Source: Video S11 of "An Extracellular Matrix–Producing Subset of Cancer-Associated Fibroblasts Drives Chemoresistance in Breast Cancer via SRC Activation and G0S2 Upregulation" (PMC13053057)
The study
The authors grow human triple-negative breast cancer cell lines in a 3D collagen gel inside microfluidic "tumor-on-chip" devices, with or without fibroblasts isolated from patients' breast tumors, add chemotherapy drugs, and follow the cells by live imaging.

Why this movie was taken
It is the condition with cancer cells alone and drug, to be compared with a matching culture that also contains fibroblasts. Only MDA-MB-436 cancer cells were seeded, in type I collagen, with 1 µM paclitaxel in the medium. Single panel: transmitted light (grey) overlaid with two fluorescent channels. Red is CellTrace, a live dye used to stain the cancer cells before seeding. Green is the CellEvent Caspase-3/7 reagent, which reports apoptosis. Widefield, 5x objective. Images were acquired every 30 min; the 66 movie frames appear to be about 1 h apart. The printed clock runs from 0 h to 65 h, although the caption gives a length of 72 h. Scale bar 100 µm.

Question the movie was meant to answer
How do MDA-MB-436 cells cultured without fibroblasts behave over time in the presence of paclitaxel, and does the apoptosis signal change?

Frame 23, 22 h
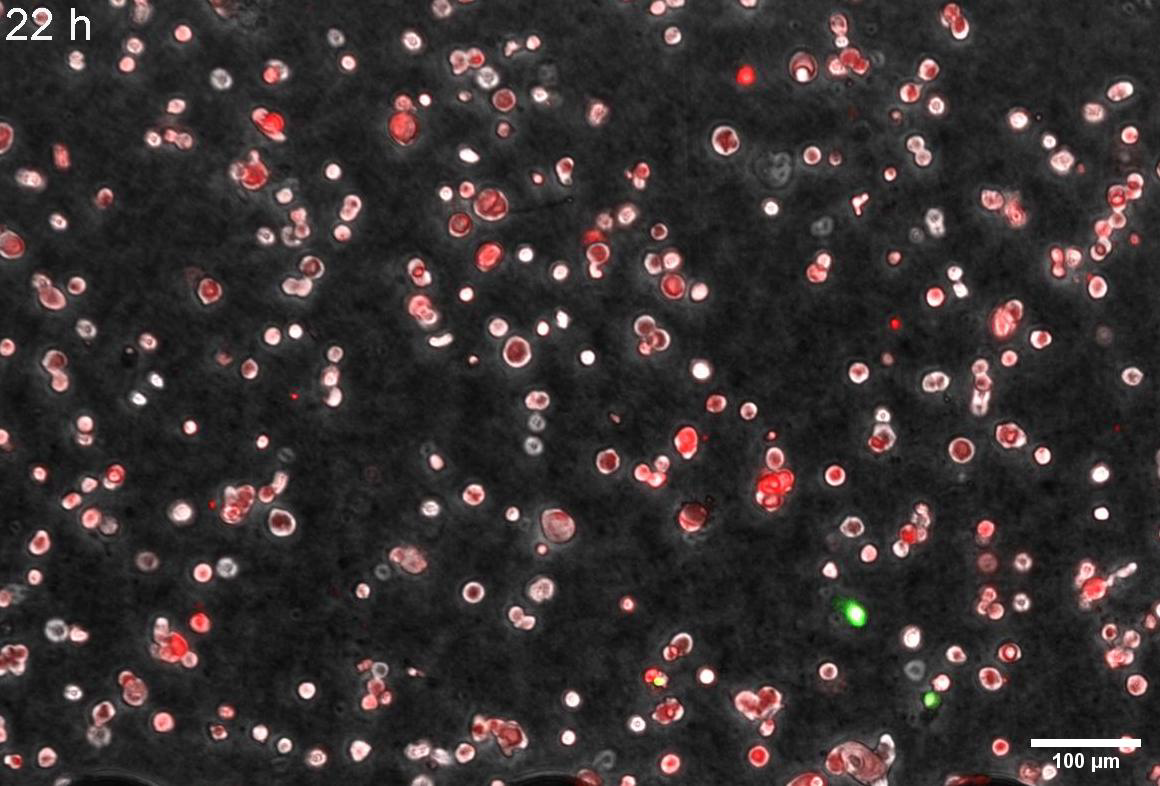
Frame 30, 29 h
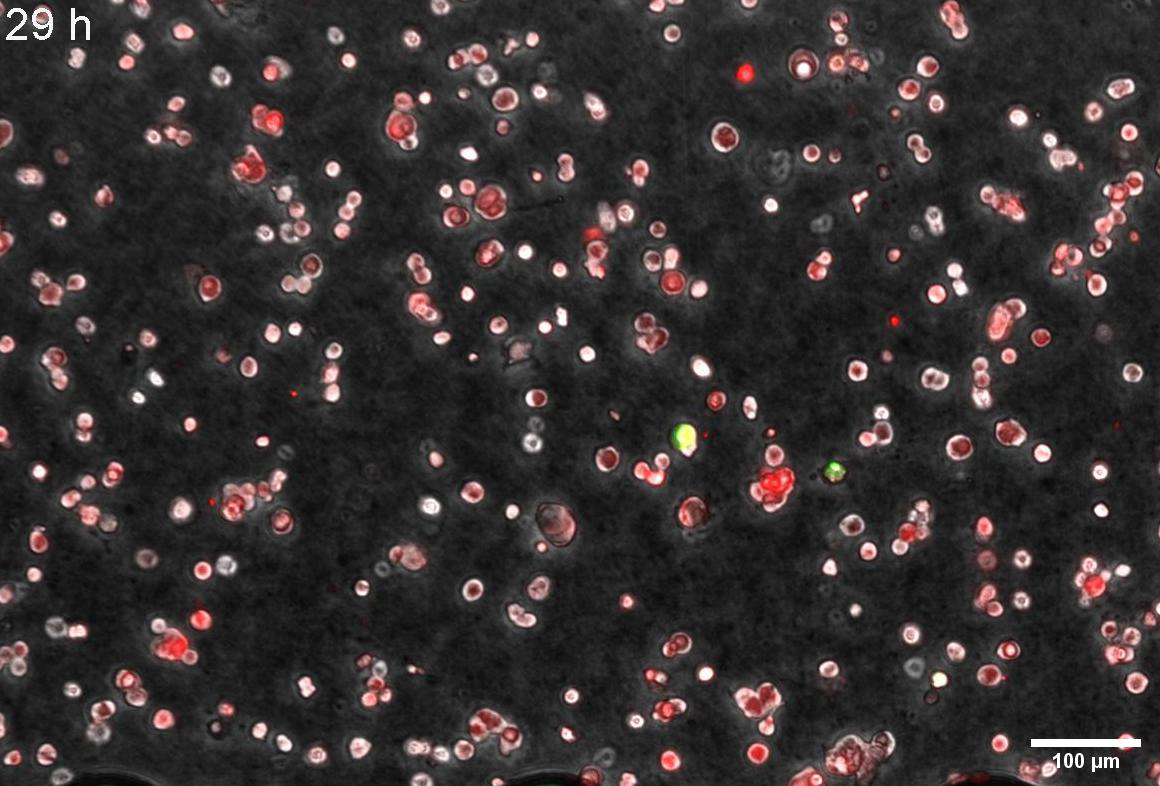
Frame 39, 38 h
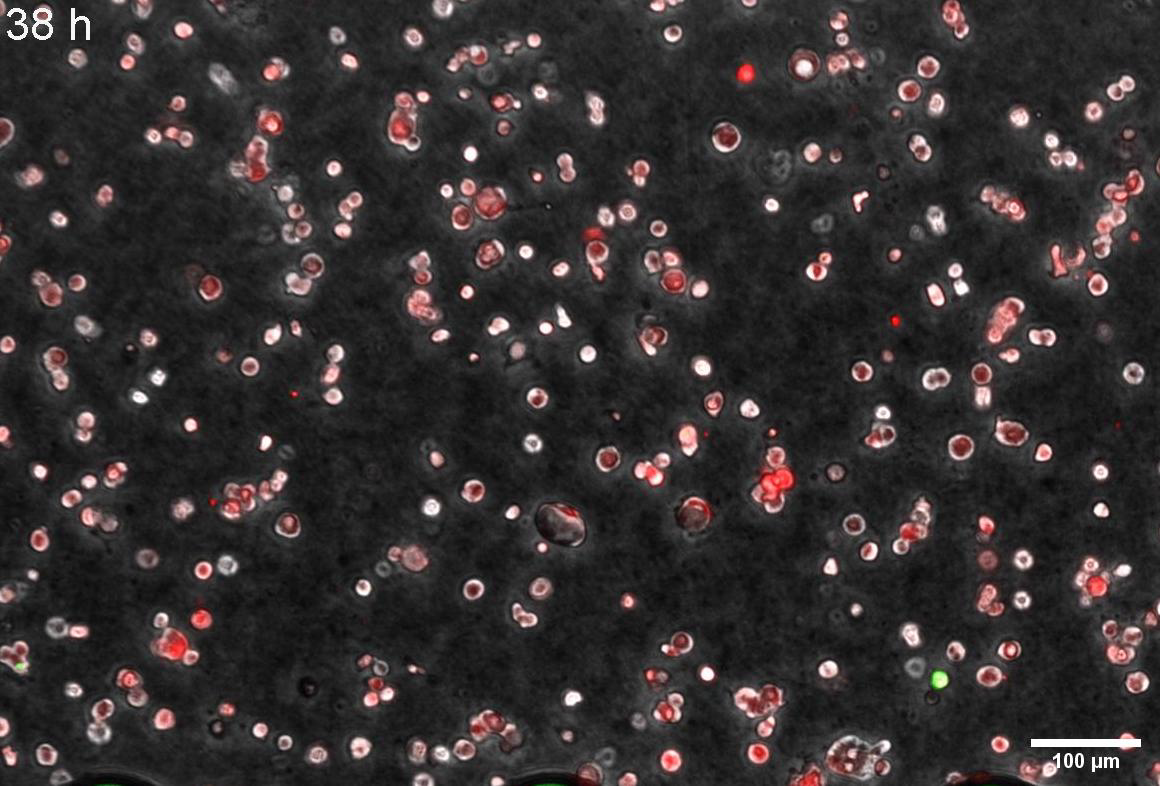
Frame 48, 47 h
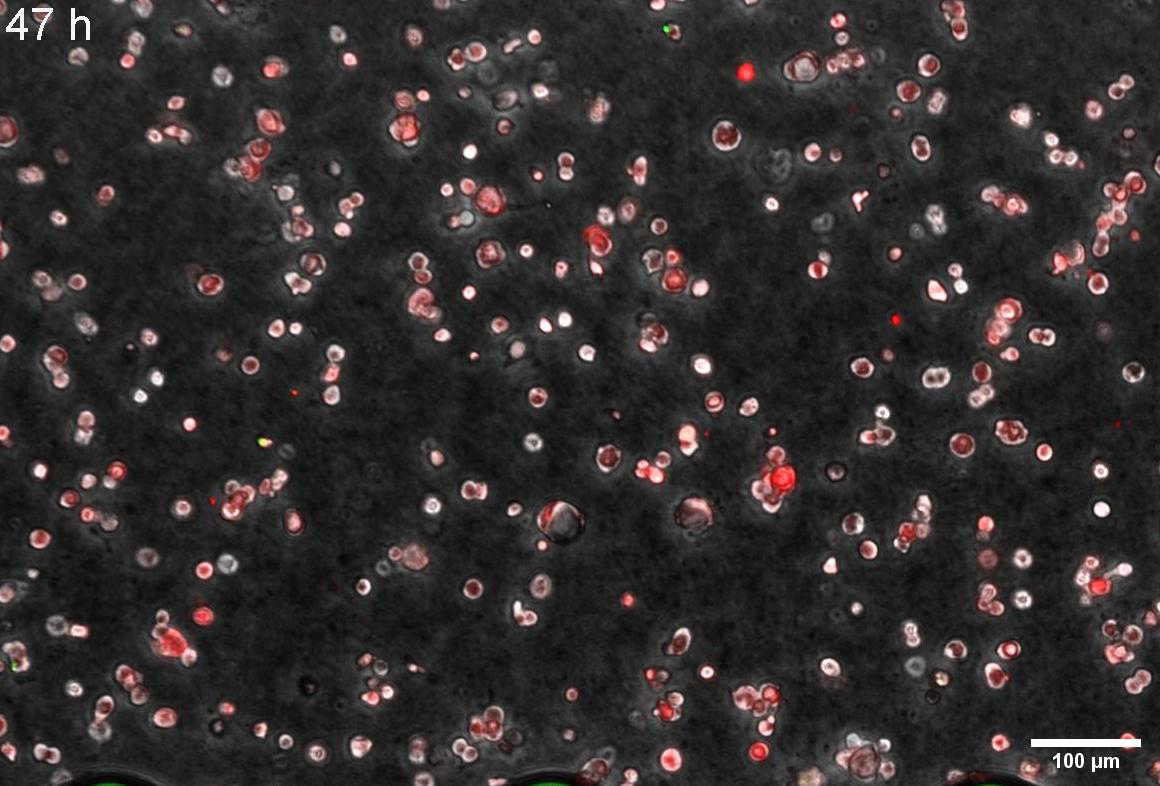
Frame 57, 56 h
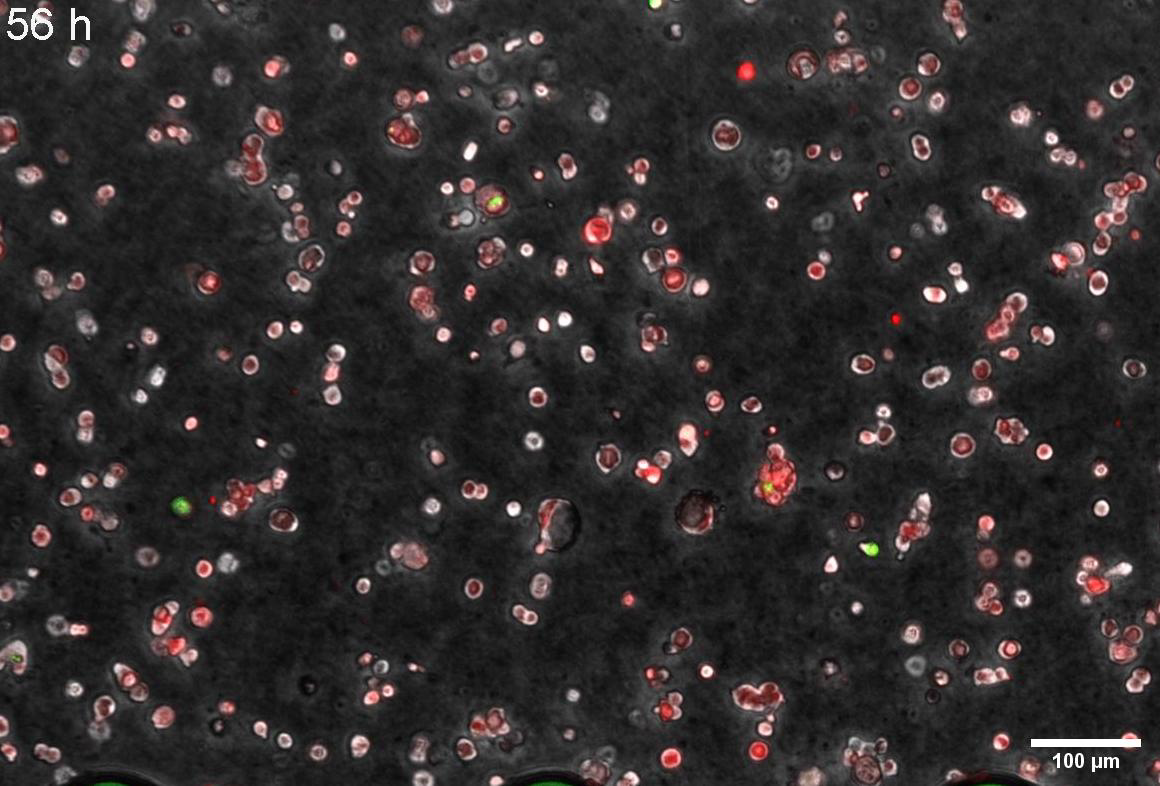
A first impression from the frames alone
Two adjacent cells swell around giant clear compartments without a clear caspase signal. Seen: the first cell pales and enlarges from about 16 h. Its neighbour follows by about 29 h. CellTrace becomes a crescent that changes side over hours, and neither lights clearly before the 63 h artefact. Established: giant vacuoles can come from macropinocytosis (methuosis), paraptosis or an emptied engulfment vacuole. Slippage to a multinucleate state would not by itself explain the clear interior. Inference: a caspase-independent response in a minority of large cells, with local sequence in neighbours either chance or a shared cause.

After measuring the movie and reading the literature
Paclitaxel-treated cancer cells inflate around one giant clear compartment
In one movie of drug-treated cancer cells, three cells slowly fill with one large clear compartment; two show no apoptosis signal by the end, but in the third the compartment breaks up and the signal then appears.

What is missing comes first. No membrane, fluid-phase or chromatin dye was used, each condition has one movie, and cells were not counted, so vacuole identity, drug dependence and caspase-independence are untested.

The structures themselves are real. In MDA-MB-436 cells given paclitaxel without fibroblasts, cell A grows from about 24 um to about 49x38 um and cell B from about 20 um (defocused) to about 38 um. Both become a thin CellTrace cap against a clear round compartment. In A, red is 104 in the cap, 4-7 inside and 22 at the far rim; B's interior keeps about a quarter or more of peak red. A's rim suggests that cytoplasm encloses the space, favouring a vacuole over a blister, but it was resolved in 1 cell. The cap drifts round the periphery over hours. Drift is small, and field-wide dye fading cannot make so sharp a boundary.

A and B give no caspase signal: green excess stays at 3-22, against 163-204 in an apoptotic neighbour. At the late flare they rise no more than the gel.

Two parts of the first reading fail. The cells are about 124 um apart, so 'adjacent' and a shared local cause are unsupported. And 'caspase-independent' goes too far: of 3 such cells, 2 are negative when filming stops, but cell C loses its compartment at frames 54-58 and then turns positive (47 at frame 63, 88-98 after; the 14 and 19 before are within noise). C's compartment is brighter and may differ in kind. One doxorubicin cell with several compartments also ends positive.

Drug dependence cannot be told. Single late stills of the untreated, untreated-plus-fibroblast and paclitaxel-plus-fibroblast movies showed 0 matching cells, which is weak evidence. The crescent in the last is a remnant following a caspase signal, and pale dye-poor profiles also occur untreated.

A giant cytoplasmic vacuole is the best reading (about 70%). Early inclusions in A and C keep an engulfment origin open, and B's residual red keeps a nuclear reading open.

The paper plots apoptosis and survival for this condition (Fig. 2L-M) and shows stills (Fig. S2C); no passage found mentions vacuoles. The kind is known: giant unilocular vacuoles in mammary cells without cleaved caspase-3 induction, and Taxol listed as a paraptosis inducer in other lines. What is left as new is the setting and, in one cell, the break-up-then-caspase order.

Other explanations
Membrane blister beside a shrunken body, ~15%. For: thin clear wall, dent at A f44. Against: red far rim in A, the cap slides round the perimeter, >30 h without lysis.
Emptied entotic or engulfment vacuole, ~20% as the origin of the vacuole (a subset of the vacuole reading). For: round bright inclusions early in A (f5-9, f18) and C (f8-14), debris round B from frame 1. Against: the compartment outgrows the inclusion and no red inner cell is seen dissolving.
Swollen nucleus or polyploid slippage, ~10%. For: paclitaxel gives large multinucleate cells; B's interior keeps red. Against: A's interior is almost dye-free; a single round nucleus this size is not expected from slippage (established knowledge). No chromatin stain.
Focus or overlap artefact, ~3%. Against: neighbours stay sharp and drift is small.
Dead remnant, ~2%. S12's crescent follows a caspase signal and then stays nearly frozen; A and B keep moving.
Missed brief caspase flash: a flash can last 1-2 frames, but that cell collapsed at once and A and B did not. Low, not excluded.

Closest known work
Nearest opened: PMC11542918 (eLife 2024; passages), giant unilocular vacuole by a macropinocytosis-like process in suspended MCF-10A and primary mammary cells with disrupted actin. Same: one giant vacuole in mammary cells, no cleaved caspase-3 induced. Differs: actin inhibitors in suspension, non-tumour cells; nocodazole had no such effect; not paclitaxel or collagen.
Also opened: PMC5342458 (2016 review; passages). Its table lists Taxol with ASTC-a-1, HeLa and U87, citing Sun et al. 2010, 'Taxol induces paraptosis...' (primary paper not opened).
Abstract openings only: PMC4329815, PMC8261248, PMC11790599 (methuosis); PMC7563411 (entosis); PMC13455339 (paclitaxel giant MDA-MB-231 cells).
Left as new: the setting (MDA-MB-436, paclitaxel, 3D collagen), the moving cap (2 cells), and the break-up-then-caspase order (1 cell).

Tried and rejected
Automatic outlines of A and B merged neighbours and lost the dark compartment; their areas and angles are not used. The S12 crescent cell: caspase-positive at f21, then an almost frozen remnant. Two S7 'clear beside red' pairs: a pale cell next to a separate red one; they do show that pale, dye-poor round profiles occur without drug. S9 cell at (887,50): red patch from frame 1, little growth. S11 cluster (860,765): small inclusions, no lasting giant compartment. Frequency per condition: not computed, no validated detector and one movie each.

